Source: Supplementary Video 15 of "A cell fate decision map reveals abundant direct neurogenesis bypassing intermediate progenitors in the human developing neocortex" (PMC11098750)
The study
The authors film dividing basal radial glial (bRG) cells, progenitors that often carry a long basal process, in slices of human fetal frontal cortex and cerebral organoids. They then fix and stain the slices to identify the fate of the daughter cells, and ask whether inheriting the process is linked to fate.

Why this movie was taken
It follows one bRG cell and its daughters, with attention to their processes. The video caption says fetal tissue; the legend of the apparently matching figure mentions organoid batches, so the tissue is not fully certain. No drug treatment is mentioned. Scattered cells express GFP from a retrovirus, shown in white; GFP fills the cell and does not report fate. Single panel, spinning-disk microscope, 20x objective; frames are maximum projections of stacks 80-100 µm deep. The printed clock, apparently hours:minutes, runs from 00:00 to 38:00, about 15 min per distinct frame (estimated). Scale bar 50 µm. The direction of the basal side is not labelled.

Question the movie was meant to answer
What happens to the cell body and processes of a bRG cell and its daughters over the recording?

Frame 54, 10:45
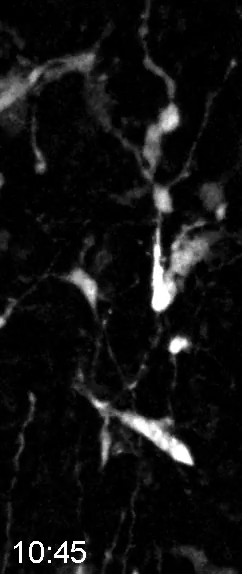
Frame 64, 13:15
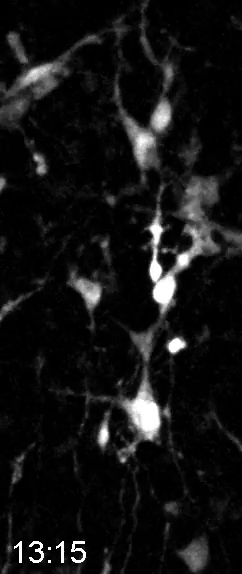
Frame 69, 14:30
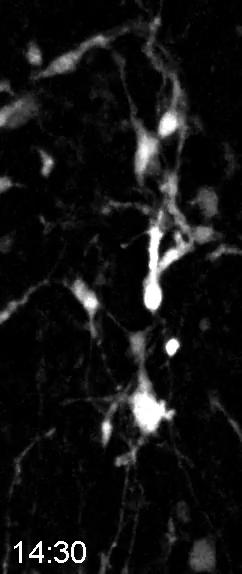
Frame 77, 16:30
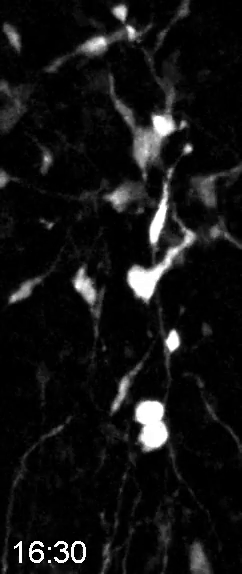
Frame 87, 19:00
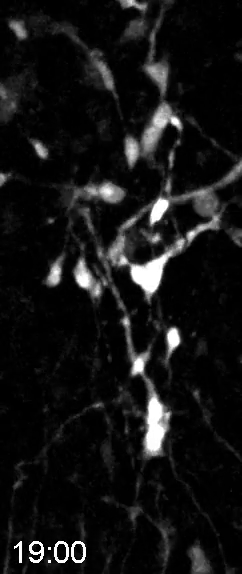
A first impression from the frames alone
In both traced pairs the process-poor lower daughter apparently returns to its sister. Seen: after the first division the lower soma drifts away, then moves up at 11:30-12:45 until it overlaps the cells beside its sister. After the 16:30 division the sisters separate at about 20:00. The lower soma stays behind, builds an ascending limb toward the bright group and merges into the mass there at 34:00-35:15. Its sister had settled at that spot. Inference: the second daughter may follow a track or cue left by the first, so sisters would regroup after hours apart. The earlier notes treat these moves separately and not as a repeated pattern. Two pairs is a small sample, and overlap weakens identity.

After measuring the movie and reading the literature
Two lagging daughter cells later rise toward sisters
In 2 of the 3 progenitor divisions examined in this one movie, the lower daughter falls behind its sister and hours later moves back up into the same cell cluster; the cause is untested, and ordinary upward movement explains it without any search for the sister.

The test that would decide the sister-cue idea, comparing sisters with random neighbours in three dimensions, could not be run. What follows is two pairs in one projected movie.

Basal radial glia divide after the cell body jumps along its process. One daughter often keeps the process; the other must make its own. The first reader saw two lower daughters fall behind and later rejoin their sisters, and suggested a track or cue left by the sister.

The movement is real in 2 of 2 pairs. After the 02:15 division the lower daughter is visible at every frame. It drifts from 23 to 52 um from its sister by 08:30, returns to 35 um at 12:00, then overlaps a dim cell beside the sister. GFP lost from its place appears above, with the total constant within 4% from 11:30 to 12:45, though not over longer times. After the 16:30 division the sisters stay 12-14 um apart for three hours, separate to 58-59 um, and from about 30:00 the lower one climbs to about 17 um. Saturation hides the end. In a third division, at 29:45, the daughters never part.

The cause is untested, and the evidence leans away from a sister cue. In pair 2 the lower cell also approached both non-sisters measured, ending 9 um from one, and rose on a different path from its sister. One unrelated cell reached the same spot. In pair 1 the landing place was a neighbour older than the division, and the sister later moved away. These neighbours lie near the sisters, so the distances alone cannot separate the ideas. Upward travel on a shared axis is the simplest account.

Of five other movies, two show a smaller, eye-read separation and re-approach, in two the daughters stay together, and one was untraceable.

The paper uses the movie to show process regrowth. In Extended Data Fig. 6 the green mark at 05:30 and 11:30 stands beside the dim cell, with the traced daughter unmarked below. This does not prove that the final SOX2+ cell is wrong: daughter and neighbour overlap from 12:00, and two somata emerge about six hours later that GFP cannot tell apart. It makes the identity in this one example uncertain; the original stacks could settle it. The nearest papers opened report process regrowth, and five searches found no regrouping of bRG sisters. This is ordinary movement, measured, with an annotation question as its most useful by-product.

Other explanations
Sister-specific cue or track: about 8%. For: 2 of 2 named pairs, smaller cases in Videos 10 and 11. Against: different path in pair 2, non-sisters approached too, later parting in pair 1. The path argument is from projection and from one pair.
General attraction to a cell cluster or scaffold: about 15%. For: one unrelated cell converges on the same spot. Against: no comparison with random movement; the cluster lies on the common axis.
Wrong identity or overlap: about 7% for the rises themselves (pair 1: GFP transfer; pair 2: continuous rise). Much likelier for any claim of contact, since stacks of 80-100 um are flattened.
Death or loss of focus of the pair 1 daughter: unlikely, because its signal moves into the upper box.

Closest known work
Nearest opened: PMC11098750 (source): same movie and process regrowth; the return is not in the passages or figure read. PMC5290330 (opened): human neuroepithelial daughters regrow basal processes; different cell type, and the passages read do not measure sister distance. Left as new: the measured separation and return in two bRG pairs, and the mismatch between the figure's green mark and the traced daughter.
Abstract or opening only: PMC5702049 (70% of sisters stay neighbours, 30% separate, intestinal organoids); PMC7467727 (outer radial glia migration); PMC7159924 (intermediate progenitors guide later stem cells in dentate gyrus). Five searches found no report of regrouping bRG sisters.

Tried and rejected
Drift, splices, repeated frames: none beyond the opening hold. Fading of the pair 1 daughter: unlikely given the GFP transfer, though that sum is steady only around the event. Automatic tracking of the dim cell failed by jumping to the sister, so its existence rests on patch brightness and images. GFP balance for pair 2 was not attempted because of saturation. Comparison with non-sisters covers two bodies in one pair, too few for statistics. Distances after pair 1 parts again were judged by eye, not tracked. Which cell leaving the pair 1 overlap is the daughter is unresolved.

